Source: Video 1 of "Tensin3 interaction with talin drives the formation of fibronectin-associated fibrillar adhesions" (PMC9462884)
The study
The authors use cultured fibroblasts and U2OS cells to ask how tensin3, a protein of integrin-based cell-matrix adhesions, is linked to other adhesion proteins such as talin and vinculin, and how this relates to adhesions and fibronectin fibrils.

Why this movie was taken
To follow tensin3-containing adhesions in living cells with and without vinculin. Both panels show vinculin-knockout mouse embryonic fibroblasts expressing full-length GFP-tensin3. Left ("vin-/-"): no vinculin. Right ("+vinFL"): the cells also express mCherry-tagged full-length vinculin, whose channel is not shown. Only the GFP-tensin3 signal is displayed, apparently in inverted grey (darker means more signal); it marks cell-matrix adhesions. Cells were on fibronectin-coated glass at 37°C, imaged by spinning disk confocal with a 100x objective. One frame every 5 min for 4 h; the printed clock reads hours:minutes, 00:00 to 04:00. Playback 3 frames/s. Scale bar 10 µm.

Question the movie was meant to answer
Does the presence of vinculin affect the behaviour of GFP-tensin3 adhesions over time, and if so how?

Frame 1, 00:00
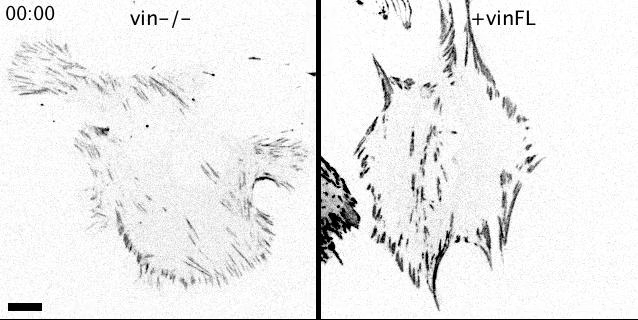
These fibroblasts grip fibronectin through integrins, whose tails recruit talin, and talin connects them to contractile actin. In other work, force on talin exposes sites for vinculin, which also binds actin and so reinforces the link. Tensin3 joins these adhesions and is typically enriched as focal adhesions near the edge mature into fibrillar adhesions, elongated structures drawn inward along actin bundles that help assemble fibronectin fibrils. By restoring vinculin to knockout cells, the experiment asks whether this clutch component alters how tensin3 adhesions form, move and disassemble.

At the start, both cells already recruit GFP-tensin3 to adhesions, so vinculin is not strictly required for that. The cell lacking vinculin carries mostly slender, faint adhesions, crowded in its fan-like lobes and along its rounded lower margin, with sparse streaks beneath the body. The rescued cell has thicker, more strongly labelled adhesions around its perimeter, concentrated at pointed corners between inwardly curved edges, a shape that suggests contractile tension on firm anchors. It also has roughly aligned rows of adhesions beneath its centre, probably fibrillar. Signal strength alone is weak evidence, since expression varies between cells, as the very bright neighbour shows. One frame cannot reveal adhesion lifetime or sliding.

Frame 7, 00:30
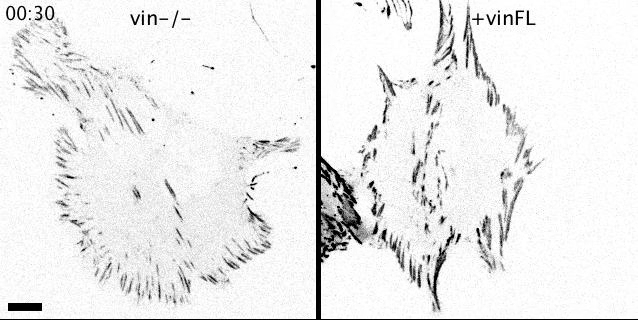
The cell lacking vinculin is rebuilding its adhesions as it changes shape, while the rescued cell mostly keeps the ones it has. Without vinculin, the left edge advances by roughly 5 µm and the lower-left edge by about 10 µm, and new GFP-tensin3 adhesions form radially behind them. The dense row that marked the old lower-left margin is lost within about 10 minutes. Most streaks beneath the body also fade, though a few central ones persist and strengthen, so slow-turnover adhesions do not strictly need vinculin. The right-hand lobe then narrows into a thin process after 00:15, its lower side detaching and leaving small tensin3-positive remnants.

With vinculin, the corners, concave edges and central rows remain recognisable. Changes are local: one corner shortens slightly, and broad, faint new adhesions form along the upper-right edge, which itself hardly advances. This fits vinculin stabilising the talin–actin link, so that adhesions hold under load; in other work, vinculin-null fibroblasts have smaller focal adhesions, adhere less strongly and migrate faster [PMC3526775]. However, protrusion itself drives turnover, and these two cells differ in how much they are moving.

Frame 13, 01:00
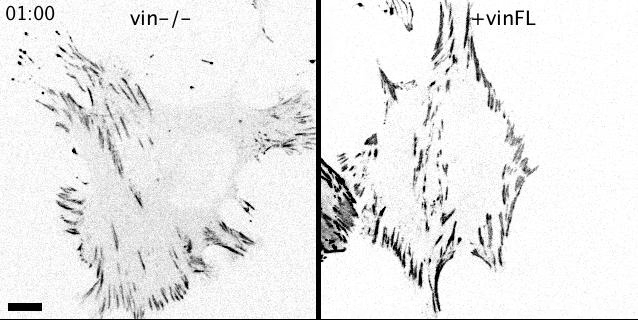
The cell lacking vinculin is shifting its grip from one side to another. Its right-hand process, narrow at 00:30, fans out from about 00:40, and new GFP-tensin3 adhesions form as it spreads. The upper-left lobe withdraws, leaving tensin3-positive dots beyond its shrinking edge, while its remaining adhesions align toward the body. The left and lower-right margins also pull in, stranding small adhesion groups. Detachment can therefore break the link on the cell side, so contractile force still reaches these adhesions without vinculin, probably through talin's own actin-binding sites. Of the central streaks that had persisted, the right-hand one fades by about 00:55, but the compact left-hand one, present since about 00:20, is still there at 01:00, and a long new streak forms just above it. Stability without vinculin therefore varies from one adhesion to the next.

The rescued cell keeps its main corners and central rows, but it is not frozen. On the side facing its bright neighbour, the streaks along its upper-left edge gather into a dense corner by 00:45 and the small adhesions below that corner thin out. New rows of small adhesions appear in the gap, although these may belong to the neighbour's own spreading edge. Vinculin thus permits local turnover while most anchors hold.

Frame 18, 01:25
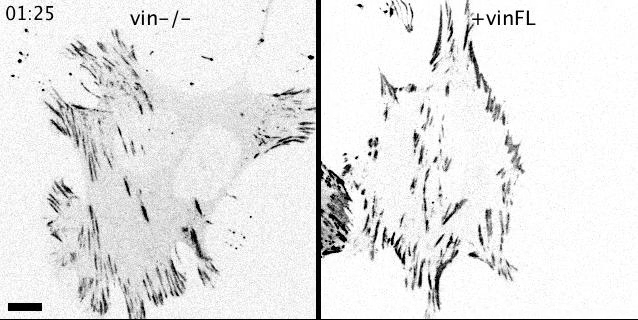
The cell lacking vinculin is still exchanging anchors. Its lower-right lobe detaches mainly between 01:05 and 01:10, stranding tensin3-positive dots. Adhesions on the cell side condense into a thick streak, probably because the remaining anchors inherit the load. Meanwhile, the upper edge and left margin push out new small lobes with radiating adhesions.

Beneath the body, the long left streak breaks up within about 10 minutes and leaves one compact piece, in line with the older left-hand central adhesion. Both strengthen and travel along their common axis, covering about 5 µm over the substrate at roughly 0.2 µm/min. That resembles reported fibrillar adhesion sliding, although growth at one end with loss at the other would look similar. The older of the two has now lasted about an hour, so vinculin loss does not abolish durable, mobile tensin3 adhesions.

The rescued cell keeps its overall layout while adjusting locally. The corner beside its neighbour thins to scattered spots, the right-hand corner draws in by about 4 µm, and an inner streak enlarges near the lower margin. Individual adhesions turn over even with vinculin, but no whole lobe is lost.

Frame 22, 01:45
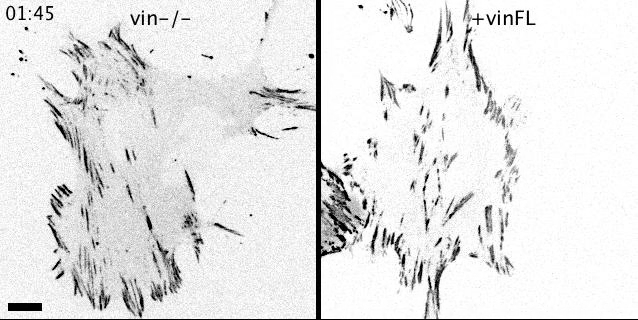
The cell lacking vinculin is losing footholds on its right side while strengthening those on the left. The small lower-right lobe lets go by 01:30, leaving tensin3-positive dots. Its thick streak collapses into a clump that breaks into spots by 01:45, so the condensation noted at 01:25 was brief. The cell regrips there within 10 to 15 minutes, extending a thin process with one strong streak from 01:35, then a small downward protrusion with fresh adhesions. The right-hand process loses much of its lower grip, while its upper adhesions gather into a tight bundle. Meanwhile, faint adhesions along the lower-left margin sharpen into distinct radial streaks, probably maturing under tension.

The two compact central streaks again shift together toward the lower margin, by 2.5 to 3.5 µm relative to fixed debris; the upper one thins. Another adhesion, just inside the retracting lower-right margin, lengthens and advances its inner end by about 8 µm toward the cell body, away from that margin. Tensin3 adhesions are therefore moving in different directions within one cell, probably along separate actin bundles. Sliding or end-biased turnover remains possible for each.

The rescued cell keeps its main layout, although its right corner flattens, a modest protrusion with faint adhesions appears above it, and the inner streak lengthens.

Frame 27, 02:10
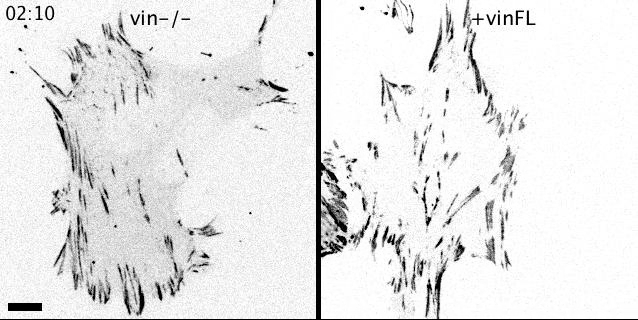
The cell lacking vinculin keeps trading footholds. On the lower right, the thin process broadens into a fan of small adhesions from 02:00, and a second protrusion with radiating GFP-tensin3 streaks appears below it by 02:05. Meanwhile, the small left-hand lobe's orderly adhesions break into spots between 01:55 and 02:10 as its edge pulls in, and the right-hand process shortens and loses anchors. Long parallel streaks build just inside the left margin, probably where remaining anchors share the tension.

Beneath the body, the paired central streaks stop advancing after about 01:50 and split into smaller pieces, so their motion was not sustained, although the front piece holds its place. The streak that had lengthened inward from the lower-right margin keeps moving inward but shortens from its outer end and breaks. One streak from the left-hand array instead strengthens while shifting inward by roughly 5 µm, again consistent with sliding or end-biased turnover.

The rescued cell retains its central rows and most corners. Adhesions strengthen in its modest upper-right protrusion, the inner streak stretches longer, and faint adhesions appear beyond the lower margin. Vinculin thus accompanies local growth on a persistent layout, although two cells cannot establish cause.

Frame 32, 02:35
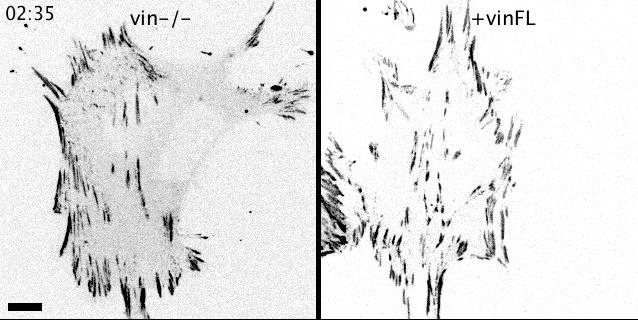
The cell lacking vinculin is regripping at its extremities while adhesions inside it consolidate. After 02:20 its right-hand process spreads a fan of new GFP-tensin3 adhesions, the upper-right process gains a thicker anchor, and the lower margin pushes out a short protrusion. The scattered spots in the left lobe reorganise into streaks along its edge, and fanned streaks on the lower left merge into one curved bundle, probably aligned by tension. The lower-right process shrinks, re-extends by 02:25 and is nearly gone by 02:35, while a compact adhesion just inside it thickens.

Beneath the body, the right-hand central streak becomes longer and more continuous, then holds, so its earlier fragmentation was not terminal disassembly. The inward-shifting streak from the left array instead weakens and splits.

The rescued cell keeps its outline and central rows but remodels more than before: its long inner streak and broad right-hand adhesions thin or fragment, as faint adhesions appear in new upper protrusions. Vinculin therefore does not make large adhesions permanent, and the contrast in stability looks less sharp here.

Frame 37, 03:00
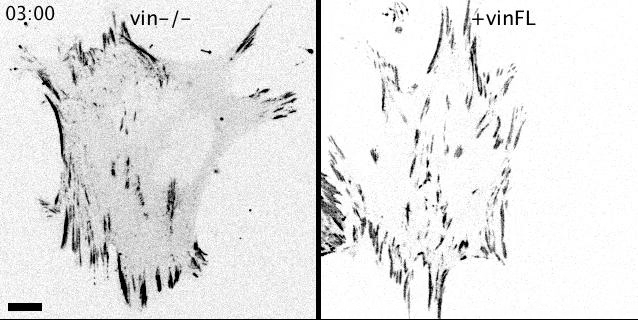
The cell lacking vinculin is now building a large inner adhesion while thinning its outer grip. The compact adhesion inside the lower-right margin lengthens steadily toward the cell body: its inner end advances by roughly 9 µm in 25 minutes, while its outer end thins to dots. This inward, outward-thinning pattern resembles fibrillar adhesion formation, so vinculin is not strictly required for it, although growth cannot be separated from sliding here. Its total GFP-tensin3 signal stops rising at about 02:50, and by 03:00 it looks looser.

At the lower edge, the downward protrusion pulls back and its adhesions thicken, whereas the lower-left streaks beside them thin, then break into dotted trails as that margin recedes between 02:55 and 03:00. The lower-right process finally lets go by 02:45, and a small left-hand protrusion gains faint adhesions from 02:55. The right-hand central streak, which seemed to hold at 02:35, breaks into spots.

The rescued cell keeps its outline and central rows. Its upper-right adhesions lengthen and align, probably maturing under tension, while the oblique chain that ran from the lower centre up to the right margin largely disappears.

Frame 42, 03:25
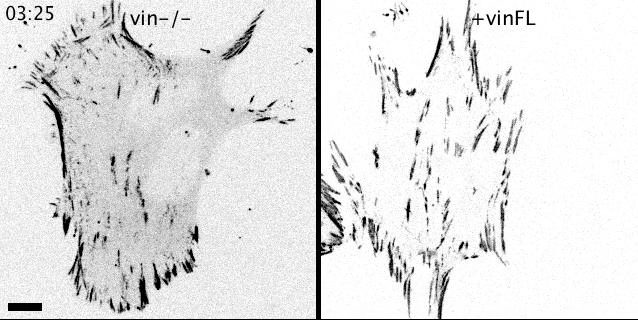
The cell lacking vinculin is spreading again on its left side, which dismantles older adhesions there as new ones form. A lobe refills the notch at the lower-left margin, advancing roughly 10 µm mostly between 03:05 and 03:15. Its faint GFP-tensin3 adhesions soon sharpen into radial streaks, while the older parallel array behind them fragments, probably because load passes to the newer anchors. The upper-left edge also fans out, whereas the right-hand process narrows and loses anchors.

The large inner adhesion frays into strands and nearly disappears by 03:25. That weakens my 03:00 comparison with fibrillar adhesion formation: its inward growth did not yield a lasting structure. Yet the central streaks nearby persist, and the right-hand one becomes more continuous again, so adhesion lifetimes differ greatly within this one cell.

The rescued cell keeps its outline and central rows. Adhesions gather just inside its lower-right corner as the tip thins, again local remodelling without loss of a lobe.

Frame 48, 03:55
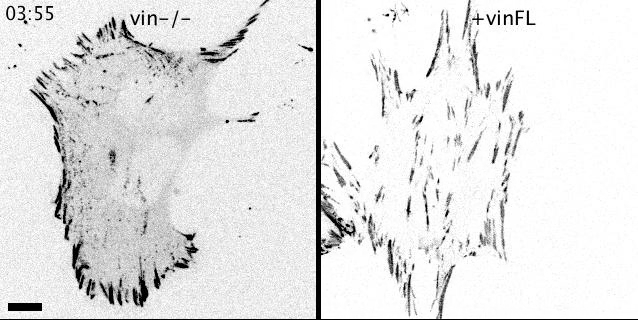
The cell lacking vinculin is shifting its grip from its interior to its perimeter. Its right margin draws in by several micrometres between the right-hand process and the lower-right corner, forming a smooth concave arc. Corner adhesions, first pointing downward, regroup as short outward-pointing streaks, probably aligning with tension along the arc. The process's fan collapses into a single bundle by 03:35, leaving tensin3-positive dots beyond it.

On the left, the long marginal streak breaks up as short oblique adhesions form along the edge, and the upper-left lobe loses scattered inner adhesions while its rim adhesions thicken. The central streaks fade from about 03:40, leaving one compact clump and thin traces, so the recovery noted at 03:25 was brief. Bleaching alone is unlikely, since rim adhesions stay strong.

The rescued cell keeps its corners and central rows, somewhat thinner, and gains small adhesions at its right edge. Its layout thus remains the more persistent, despite local turnover.

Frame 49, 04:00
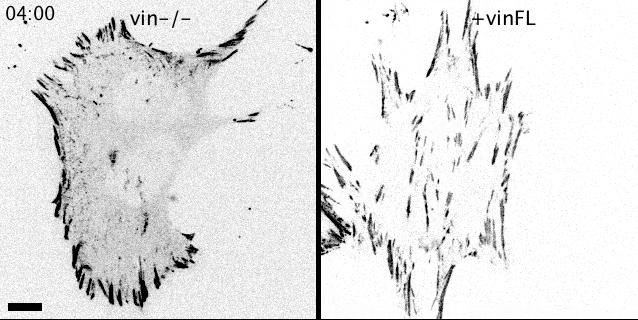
The cell lacking vinculin continues to lose interior adhesions while holding its rim, though not uniformly. Behind the upper-left edge, a transverse row of GFP-tensin3 adhesions fades to faint traces within five minutes, the oblique chain below it thins, and a short isolated streak shrinks to a dot. The neighbouring rim streaks stay strong, so this is probably selective disassembly, perhaps as load shifts to the edge. The compact central clump persists without moving, and the lower end of the right-hand central streak darkens again; a single frame cannot show whether that lasts.

The rescued cell barely changes: its corners and central rows remain, with slight thinning at the lower-right tip.

Over four hours, both cells form and lose tensin3 adhesions, but the cell lacking vinculin repeatedly exchanges whole lobes, whereas the rescued cell keeps a recognisable layout. That layout outlasts its parts: within the rescued cell's central rows, most individual adhesions have also been replaced since 00:00. The contrast fits vinculin slowing adhesion turnover, probably by reinforcing the talin–actin link. With one cell per condition, and different amounts of protrusion, it remains suggestive.

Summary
Integrins grip fibronectin, and talin links them to contractile actin. Vinculin is known to reinforce that link; vinculin-null fibroblasts have smaller focal adhesions and migrate faster [PMC3526775]. Tensin3 joins these adhesions and becomes enriched in fibrillar ones [PMC12637021].

Both cells recruit GFP-tensin3 from 00:00. The cell lacking vinculin rebuilds its grip repeatedly. Its dense lower-left row disappears within about 10 minutes, and its upper-left lobe withdraws by 01:00. It loses lower-right footholds around 01:05–01:30, regrips there by 02:10, and refills a left-hand lobe at 03:05–03:15. One central adhesion persists from about 00:20; between 01:00 and 01:50 it and a newer piece travel 8–9 µm along their axis, then stop and fragment. A large inner adhesion grows until about 02:50 and is nearly gone by 03:25. By 04:00 strong adhesions line the rim, while few remain inside.

The rescued cell keeps its central rows and several corners as a layout, although individual adhesions within the rows are replaced over hours. It also remodels: its right-hand corner flattens by 01:45, an upper-right protrusion forms and matures from 01:45 to 03:25, and the lower-right adhesions are rearranged by 02:35.

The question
The movie answers partly. Vinculin is not required for tensin3 adhesions to form, strengthen, shift or, in a few cases, persist. Its presence accompanies slower exchange: about 80% of the rescued cell's adhesion area still overlaps adhesion 25 minutes later throughout the movie, against about 35% early and 60% late without vinculin. After one hour the values are about 46% and 28%, where chance alone would give about 10%. By four hours both are close to chance, so vinculin slows turnover here and does not make adhesions permanent. The cell without vinculin also exchanges whole lobes, which the rescued cell does not. This fits vinculin stabilising adhesions under tension. However, there is one cell per condition, their protrusive activity and probably their expression differ, and the gap narrows as the cell without vinculin settles, so cause and average lifetimes remain unproven. Tracking adhesions across many cells would be needed.

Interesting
1. Without vinculin, inner adhesions come and go: those more than 5 µm from the edge make up about a fifth of the adhesion area at 00:00, two fifths at 01:00 and a sixth at 04:00. Inner adhesions may form but fail to be maintained, while rim adhesions take the load. The loss after mid-movie is clear in this cell; its cause is a guess. The apparent rise in diffuse signal is not evidence of tensin3 release, because the empty background brightens in the same proportion, as a display change would do. Test: calibrated intensities in many cells, plus FRAP.

2. Paired central streaks move together over the substrate at roughly 0.2 µm/min without vinculin (01:00–01:50), and another streak advances its inner end by about 8 µm away from the lower-right margin (01:25–01:45). Separate actin bundles may pull them through talin or tensin3 itself, since talin is nearly absent from mature fibrillar adhesions [PMC12637021]. The movement is fairly sure, its mechanism not: sliding and end-biased turnover look alike. Test: photoactivated tensin3 with labelled actin, talin and fibronectin, with or without myosin inhibition.

3. Retreating lobes of the cell without vinculin leave tensin3-positive dots on the substrate (01:00, 01:25, 03:55). The membrane or actin link may break before the integrin–fibronectin bond. The dots are clear, but the breakage site is a guess. Test: co-image integrin, talin and a membrane marker, and compare dots per retraction with vinculin restored.

